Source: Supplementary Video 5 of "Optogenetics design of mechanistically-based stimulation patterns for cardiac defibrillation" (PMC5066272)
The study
The authors build a wide-field macroscope that maps electrical activity in whole, isolated, perfused mouse hearts and can stimulate Channelrhodopsin2 (ChR2) with patterned blue light. They use it to study ventricular tachycardia (VT) and ways of stopping it.

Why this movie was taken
It is one of two recordings characterising induced VT before any light intervention. Hearts were perfused with glucose-free, non-oxygenated solution to mimic ischaemia, then given a short high-frequency electrical burst to trigger sustained VT. Contraction was blocked with blebbistatin. The heart is stained with the red-shifted voltage-sensitive dye di-4-ANBDQPQ; the movie shows its fluorescence change (ΔF/F0), with electrical activation in red and baseline in cyan. Single panel, 100 x 100 pixels, about 0.1 mm per pixel; no spatial or temporal averaging in the ΔF/F0 processing. Filmed at 2,000 frames per second; printed clock 0.0 to 60.0 ms. Whether this particular heart expresses ChR2 is not stated.

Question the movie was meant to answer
How does electrical activation travel over the heart surface during induced VT, along what path and in what direction?

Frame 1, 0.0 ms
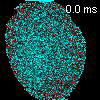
An earlier wave is probably still passing through the muscle at the apex of this isolated mouse heart, while most of the ventricular surface is at rest. At the presumed apex, and fading up the lower part of one lateral wall, the di-4-ANBDQPQ signal is roughly half to two thirds of the way up its local range, so these myocytes are partly depolarised, either still repolarising or not yet fully fired. This shows as weaker baseline signal rather than a bright front. The isolated activated points along both lateral rims are mostly noise from the dimmer, curved edge.

In a normal beat, the conduction system excites the ventricles almost together. Sodium channels depolarise each myocyte, and gap junctions pass current to its neighbours, faster along the fibres than across them. Each cell then stays refractory until it has repolarised, which normally stops a wave from re-exciting its own path.

Here, glucose-free, non-oxygenated perfusion has stressed the muscle. In other work, metabolic stress opens K-ATP channels and shortens action potentials (PMC4786327); with slowed conduction this favours re-entry. A rapid electrical burst then triggered VT. Blebbistatin blocks myosin, so the tissue still fires but barely contracts. The coming frames test which way activation travels; one frame cannot distinguish a re-entrant circuit from a focal source.

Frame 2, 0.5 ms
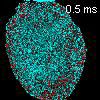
Most of the ventricular surface is still at rest, and no front has formed on the lateral walls. The one possible change lies on the lateral wall just above the presumed apex, where activated points now sit closer together and some join into short runs. It borders the apical muscle that was already partly depolarised at 0.0 ms, so the cluster could be the next myocytes along firing. Elsewhere the points have reshuffled rather than persisted, as noise would, and one frame cannot establish it.

Half a millisecond is very short for this tissue. In other paced mouse hearts, electrodes measured about 0.3 mm per ms along the fibres and 0.2 across them (PMC3106008), so a front would advance only about 0.1 to 0.2 mm between frames. Each pixel also pools light from many cells at different depths, which spreads the optical upstroke over several frames (PMC6798176). A real activation should therefore emerge as a patch that fills in and then spreads; if this patch disperses instead, it was noise.

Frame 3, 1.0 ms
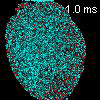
The lateral walls, base and centre stay at resting potential, while the apical muscle remains partly depolarised. On the free lateral wall, the activated points change position from 0.5 to 1.0 ms without joining up, which is flicker rather than conduction.

The patch just above the presumed apex has neither filled in nor dispersed. Its short runs have broken up, yet activated points remain denser there than over the central epicardium. Because the reduced baseline signal runs continuously from the lower far wall through the apex to this patch, the bias is unlikely to be only noisier signal from the curving wall. The myocytes there could be finishing repolarisation from the previous VT wave or just beginning the next upstroke as that wave reaches them through the apex. The direction of change should separate these: late repolarisation should fade, an upstroke should grow and recruit neighbouring muscle, and noise should stay as it is.

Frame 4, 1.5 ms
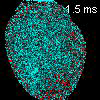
The myocytes near the presumed apex are probably beginning to depolarise. Activated points there have grown denser since 1.0 ms, merging into a compact clump on the lateral wall just above the apex, with more points scattered from it toward the apex and the adjoining central muscle. Growth argues against late repolarisation, which should fade, and steady noise is now a weaker explanation, although a single half-millisecond step is not proof. The central and basal epicardium remains at rest.

The patch is still speckled, as expected early in an upstroke: sodium channels are probably opening in some of the cells each pixel pools, so the average signal only just clears the noise. The clump adjoins apical muscle that has been partly depolarised since 0.0 ms, so the simplest source is the earlier wave arriving across the apex. A wave surfacing from deeper muscle or the unseen side, or a local focus, is not excluded.

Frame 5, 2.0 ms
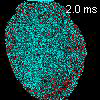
The myocytes just above the presumed apex still look as if they are in an early, incomplete upstroke. The clump on the lateral wall has kept its place since 1.5 ms, and activated points form a broken band from it toward the apex, where muscle was already partly depolarised. Shot noise would have reshuffled, so this persistence favours real depolarisation. The centre of the depolarised area has moved about 1 mm through the apex toward this wall since 0.0 ms, as if a wave were crossing the apex. The central epicardium stays at rest.

Activated points are also somewhat denser along the same lateral wall toward the base, some in short runs. At the usual mouse conduction speeds, the apical patch could not have reached muscle several millimetres away in half a millisecond. If these points are real, activation is also arriving around that side of the heart or from deeper muscle. The opposite border and base also show more scattered points, however, so noisier signal at the rim is the likelier explanation.

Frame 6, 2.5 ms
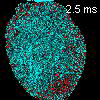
The myocytes just above the presumed apex are now very likely depolarising as a group. Their patch has filled in since 2.0 ms, with activated points packed more closely and almost no baseline signal in its core. It also reaches slightly further toward the central epicardium, where a few strongly activated points sit ahead of the main cluster. This is what an upstroke should do as sodium channels open in more of the cells pooled in each pixel. The ragged inner edge may mean that current through gap junctions is starting to recruit neighbours, but one step cannot separate spread from the same area simply brightening.

The scattered points along the lateral wall toward the base have thinned rather than filled in, so a broad arrival along that side is not yet supported. The patch is joined to the apex by partly depolarised muscle, and the strongest signal has shifted from the apex into it. Activation therefore probably comes across the apex from the far side, although muscle out of view below or deeper in the wall could also feed this site.

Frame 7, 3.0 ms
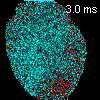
The myocytes just above the presumed apex are continuing their upstroke. Their patch holds its place for another half-millisecond, its strongest points packing together on the apical side, while weaker intermediate signal fringes it toward the base. That fringe probably marks pixels where only some of the pooled cells have fired. The depolarised muscle now forms a band from the apex into this patch, strongest at the patch, which keeps a wave arriving across the apex as the best explanation.

The lateral wall has changed more. Activated points at its mid-level, where a loose group was already present at 2.5 ms, now form small clusters, and others are strung between them and the apical patch. A separate arrival along this side is plausible again. Conduction from the patch could not cover that distance so fast, so some mid-wall muscle may be depolarising on its own schedule, as when a wave comes around from the unseen side or up from deeper layers. A single small apical focus fits less well. The central epicardium shows only flicker and remains at rest, available to be excited.

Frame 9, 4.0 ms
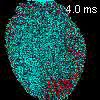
The myocytes just above the presumed apex are now depolarising as a broader, more continuous sheet, and their activation is moving from the apex onto the lateral wall. Since 3.0 ms the patch has widened toward the central apical muscle and, on its other side, along the lateral rim. The inward gain is only a few tenths of a millimetre, compatible with ordinary gap-junction conduction, though muscle already in its upstroke could simply have crossed the display threshold. The apical muscle on the far side of the patch is meanwhile losing depolarisation, which fits a wave that came from there and is leaving repolarising cells behind. The patch's straight edges follow video compression blocks, so they do not mark a line of conduction block.

The weak fringe toward the base has not filled in and was probably mostly noise. Small mid-lateral clusters have persisted but stay sparse, so a separate arrival along that wall remains possible, weaker or later there than at the apex. The central epicardium is still at rest and presumably excitable.

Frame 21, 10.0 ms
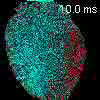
The myocytes of the lateral wall have now depolarised as a nearly continuous strip, so the arrival along this side that I kept open is confirmed. Activated points thickened at mid-wall by 5 to 6 ms as a second patch, separate from the apical one; the wall between them filled in last, at about 8 to 9 ms, and by 10 ms strong signal reached well toward the base. Activation therefore climbed from the apex but also broke through at mid-wall, probably from the unseen side or deeper muscle, before the two merged.

The first patch weakened from about 6 ms, its central apical part first, leaving mixed signal. Those cells are probably starting to repolarise, since mouse action potentials fall quickly early on and metabolic stress can shorten them further. The apex and lower opposite wall, partly depolarised at 0.0 ms, have fallen close to baseline, as expected behind a wave.

The central epicardium remains near baseline. Slow conduction across fibres or residual refractoriness could be holding the wave at the lateral wall; the strip's straight inner edge follows compression blocks, so it is not evidence of block.

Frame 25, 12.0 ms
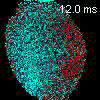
The lateral-wall myocytes stay depolarised while the activation creeps toward the base and slightly inward. From about 11 ms, activated points appear just inside the basal half of the strip. By 12.0 ms strong signal reaches several tenths of a millimetre nearer the base and thins gradually toward the central epicardium. Such a gradient fits an upstroke in progress, with depolarised cells passing current through gap junctions to resting neighbours. The straight inner edge has gone, confirming that it was a compression artefact. Because the picture also sharpened at 12.0 ms, some of the apparent inward advance, and the scattered points elsewhere, may not be new.

Nearest the apex, where activation began, signal is now sparse and mixed, supporting the repolarisation I proposed at 10.0 ms. With the apical end recovering while the basal end recruits, the apex-to-base direction along this wall looks firmer. The centre and opposite wall remain near baseline. Whether the source is re-entrant or focal is still open.

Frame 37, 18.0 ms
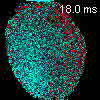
The wave is moving on toward the base while the lateral-wall myocytes behind it repolarise. The strongest signal has shifted from the apical and mid-lateral wall to the basal shoulder; mid-wall signal thinned progressively from about 14 ms, leaving scattered points. The strongest point gained roughly 1.5 mm in 6 ms, or about 0.25 mm per ms. Paced mouse ventricles conduct at about 0.2 mm per ms across the fibres and 0.3 along them, and slower at short intervals (PMC3106008), so this needs no exceptional slowing. The curving surface makes it a rough estimate.

Each region stays strongly depolarised for only about 10 ms, consistent with rapid early repolarisation by potassium currents. The muscle behind is probably still partly refractory, which would keep the wave from turning back.

Short runs of activated points now lie along the base toward the opposite side, more than at 12.0 ms, where the picture was equally sharp. The wave may be starting to turn across the base, but this needs to persist. Re-entry remains unproven.

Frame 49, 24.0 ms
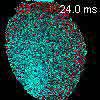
The activation is crossing the base toward the opposite side, so the turn I suspected at 18.0 ms now looks real. Strong signal first concentrated in the myocytes of the basal shoulder, then edged along the base; the middle of the base was about half-activated by 22 ms and is still rising at 24.0 ms. A broken band continues to the far basal corner, but there it is weaker and partly noise. The equally sharp picture at 18.0 ms showed only short runs along the base.

The crossing is gradual. The strongest depolarisation advanced about 1.5 mm from shoulder to mid-base in 6 ms, roughly 0.25 mm per ms, much like its approach to the shoulder. One wave passing current from cell to cell therefore explains it without several sites firing together. Some of this rim could also be atrial tissue.

Behind the wave, the lateral wall has largely repolarised, leaving scattered points, and should be regaining excitability as its sodium channels recover. The central epicardium still shows no coherent upstroke. The curved path is compatible with re-entry, but no circuit has closed yet.

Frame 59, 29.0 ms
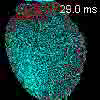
The activation is finishing its passage across the base and probably starting to turn down toward the opposite wall. Over 25 to 26.5 ms the strongest signal lay at mid-base and toward the first basal shoulder; by 29.0 ms it has moved to the far half of the base and its corner, with a strong edge just below it on the epicardium from about 28 ms, while the first shoulder has mostly cleared. Resting myocytes ahead are being recruited as those behind repolarise.

The centre of the strong signal has moved roughly 1.5 mm since 24.0 ms, about 0.3 mm per ms, similar to the first half of the crossing or slightly faster. This steady, ordinary pace supports a single front travelling through coupled muscle.

The lateral wall looks more fully recovered, but compression has smoothed away scattered points. The opposite wall below the corner shows no clear front, and an atrial contribution at this rim remains possible. Re-entry is still unproven.

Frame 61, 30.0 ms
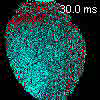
The wave is turning from the base onto the opposite wall. Depolarised myocytes now form a curved band from mid-base through the far basal shoulder, with points continuing a short way down the rim. At 29.0 ms I saw no clear front below that corner, but smoothing probably hid it; because the picture sharpened at 30.0 ms, this step gives no reliable speed. The band lies below the extreme base, on what looks like ventricular epicardium, so an atrial source is less likely to explain it.

Ahead of the band, the lower opposite wall stays near baseline, so its myocytes are probably excitable and available for recruitment through gap junctions. The first lateral wall carries only scattered points, supporting repolarisation there. A few of these gather just above the apex, where activation first appeared, but the initial scatter was also dense there, so they do not yet show a returning wave. Re-entry remains unproven.

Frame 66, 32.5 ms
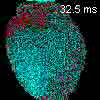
The wave is moving around the far basal shoulder and starting down the opposite wall, as the turn seen at 30.0 ms predicted. Scattered activated points there have become a coherent patch of depolarised myocytes, strongest at the shoulder from about 31 ms. By 32.5 ms weaker signal continues along the rim for roughly 1 mm below it, where only separate points lay before. This growth is stepwise over several frames, though compression smoothing makes its speed unreliable and gives the patch its straight inner edges.

The first basal shoulder has cleared, while mid-base stays partly depolarised, which fits a wave tail repolarising in the order it was activated. The lower opposite wall remains at baseline, so its myocytes are probably recovered and excitable ahead of the front.

The scattered points just above the apex at 30.0 ms have not formed a patch, so they were probably noise. That site has not visibly re-fired about 31 ms after its first upstroke, so the VT cycle there is probably longer than this. Re-entry stays unproven.

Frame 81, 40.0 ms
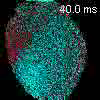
The wave is travelling down the opposite wall toward the apex, as its turn at the shoulder predicted. The strongest depolarisation shifted from the far basal shoulder at 32.5 ms to the upper and middle part of this wall at 40.0 ms, with the rim leading. That is about 2 to 2.5 mm in 7.5 ms, or roughly 0.3 mm per ms, ordinary for mouse ventricle and slightly faster than my estimate across the base. The myocytes also fired some way inward, with a slanted edge around 37.5 ms that reached muscle near the midline in the basal half; the squarer edges at 40.0 ms are compression.

Behind the wave, the base has largely repolarised. Ahead, the lower wall and apical muscle remain at baseline and are probably excitable.

The path now covers the first wall, base and opposite wall in one rotational sense around a central strip that has not clearly fired, which favours re-entry over a simple focus. The original site near the apex has still not re-fired, so the circuit remains open; activation reaching it via the apex would be the key evidence.

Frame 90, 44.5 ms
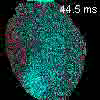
The wave has advanced into the lower opposite wall, heading for the apex, while the muscle behind it repolarises. Strong signal in the upper and middle wall held until about 42 ms, then thinned. Meanwhile the lower wall has climbed from full baseline at 40 ms to most of its upstroke by 44.5 ms. Its myocytes look less bright because their resting signal is the deepest on the heart, but measured from that level the depolarisation is nearly as large as higher up, so the wave is not dying out.

The muscle ahead agrees: the area firmly at baseline has shrunk toward the apex as cells at its edge start their upstroke. The front is covering roughly 0.3 to 0.4 mm per ms on this wall, ordinary for mouse ventricle, though compression blurs its edges.

Apical muscle is still resting. Small clusters on the first lateral wall at 44 to 44.5 ms resemble earlier flicker, so its original site has not convincingly re-fired and the circuit remains open.

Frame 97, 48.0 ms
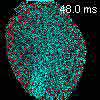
The wave is now carried by the lower opposite wall and is closing on the apex. The mid-wall patch broke up through 45 to 46 ms, inner side first, as its myocytes repolarised, with weak signal lingering at the upper rim. At 48.0 ms activated points run densely down the lower wall, and measured from its own resting level the strongest depolarisation lies there, within about 2 mm of the apex. The picture sharpened abruptly at 48.0 ms, but the equally sharp 42.0 ms picture showed almost no activation in this muscle, so the change is real.

The muscle firmly at baseline has retreated to a small apical area whose edge is just beginning to depolarise. This is a wave recruiting resting cells ahead through gap junctions, rather than conduction failure.

Points near the apex on the first wall's side are scattered, much like the noise at 0.0 ms, so the original site has not re-fired. If this is re-entry, the wave should next enter the apical muscle, which was already partly depolarised at 0.0 ms.

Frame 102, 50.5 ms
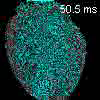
The wave is entering the apical muscle from the opposite wall. Myocytes on that side of the apex, which held the deepest baseline signal through 48.0 ms, have begun a clear upstroke by 50.5 ms and are about a third to half of the way up. The change shows as baseline signal draining away rather than as a bright patch, so it is easy to miss. Depolarised muscle on the lower opposite wall supplies the current, and that wall is already starting to repolarise behind the front.

On the first lateral wall, a few activated points just above the apex at 49 to 49.5 ms and a looser mid-wall group at 50.0 to 50.5 ms do not raise the average signal there above its resting level. They are flicker, so this wall has not re-fired.

The front now reaches the apex, although its middle and the side nearest the first wall remain near rest. Crossing it would close the path to the site where activation climbed the first wall, which would be direct evidence for re-entry.

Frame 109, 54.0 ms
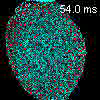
The apical muscle has now depolarised, carrying the wave down from the opposite wall and into the apex. Since 50.5 ms these myocytes have completed most of their upstroke, and the front has moved about 1 mm across the apex toward the first lateral wall. The picture sharpened at 54.0 ms, adding scattered points over the whole heart, but the equally sharp 48.0 ms picture had deep baseline signal in this apical muscle that has now gone. The opposite wall above it is repolarising.

The first lateral wall is still at rest. The loose mid-wall points at 50.5 to 53.5 ms never persisted or raised its average signal, whereas the first activation built a compact patch within about 2 ms. Its sodium channels have had some 40 ms to recover, so this muscle should be excitable when the front arrives.

The wave has therefore followed one rotational path up the first wall, across the base, down the opposite wall and into the apex. That is strong evidence for re-entry, and the original site should be next.

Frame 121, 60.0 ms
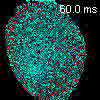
The wave lingers in the apical muscle, and the heart has returned to almost the same state as at 0.0 ms. The myocytes on the opposite side of the apex stay depolarised from about 54 to 60 ms, while the lower opposite wall above them repolarises. From about 55 to 57 ms the middle of the apex, and then the muscle just above it on the first wall, rises slightly above rest. At 60.0 ms this first site reads as it did at 0.0 ms, clearly nearer activation than in the equally sharp 54.0 ms picture, but no compact patch like the one at 2.5 ms has formed yet. The pause suggests slow conduction across the apex, or a detour through muscle out of view below it.

Clumps on the upper opposite rim are a slow repolarisation tail or noise.

The recording thus shows one full turn: up the first wall, across the base, down the opposite wall and back into the apex, around a narrow central strip that hardly responded. The pattern repeats after about 58 to 60 ms, near 1,000 cycles per minute. This fits sustained re-entry; only the next upstroke of the first wall lies beyond the last frame.

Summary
Ventricular myocytes fire when sodium channels open, pass current to neighbours through gap junctions, then stay refractory until they recover. In this metabolically stressed heart, one wave made essentially a full turn over the visible surface. At 0 ms it was already in the apical muscle, partly depolarised there and on the adjoining opposite wall, while the rest was at rest. Myocytes just above the presumed apex, on the first lateral wall, depolarised from about 1.5 to 2.5 ms. A second site broke through at mid-wall by 5 to 6 ms, and by 10 ms the wall was active. The strongest activation reached the basal shoulder by 18 ms, mid-base at about 22 to 27 ms and the far shoulder by 32.5 ms. It lay on the upper and middle opposite wall at 40 ms, on the lower wall at 44.5 to 48 ms, and in the apical muscle from about 50 ms. By 58 to 60 ms the surface looked as it had at 0 ms, and the first site was beginning to rise. Front speeds were roughly 0.2 to 0.5 mm per ms, approximate because noise and compression blur the front.

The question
The movie answers this well. Activation travels up the first lateral wall, across the base, down the opposite wall and back into the apex, counterclockwise as viewed if the image is not mirrored. The frames at 2.5, 10, 18, 24 to 32.5, 40, 48 and 54 ms show it. The last third is easy to miss, because the lower opposite wall and apex start from the deepest baseline signal and lose it rather than turning bright. The cycle is about 58 to 60 ms, near 1,000 per minute. This fits one large re-entrant circuit. Two gaps remain: the last frame precedes the next full upstroke of the first wall, and the mid-wall breakthrough and slow apical step imply that deeper or unseen muscle takes part. A repeating focus is therefore unlikely but not strictly excluded.

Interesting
A narrow central strip, about 3 mm long and 1 to 2 mm wide, changed by less than about a third as much as the muscle on either side. Muscle on its two sides fired some 30 to 40 ms apart, as expected across a line of block or at the core of a rotating wave. I am fairly sure of the weak response, but not whether the strip is refractory, injured or only electrotonically driven. Averaging many cycles and pacing the strip directly would test this.

The wave seemed slowest around the first basal shoulder and base (about 0.2 to 0.3 mm per ms) and across the apex (about 0.2), and faster down the opposite wall (about 0.3 to 0.4). Paced mouse ventricles conduct at about 0.3 mm per ms along fibres and 0.2 across them (PMC3106008), so fibre direction alone could explain this, with uneven metabolic injury as an alternative; confidence is low. Pacing from several sites before and during stress, then mapping fibres, would separate them.

Each region was strongly depolarised for only about 10 to 12 ms of a nearly 60 ms cycle. A wide excitable gap may therefore exist between the wave's tail and its next front, and in other work such a gap is what brief, well-placed stimuli can fill to stop re-entry (PMC6563676). Confidence is moderate, since stressed myocytes can stay refractory after repolarising. Timed premature stimuli would measure it, and longer panoramic recordings would show the hidden part of the path.

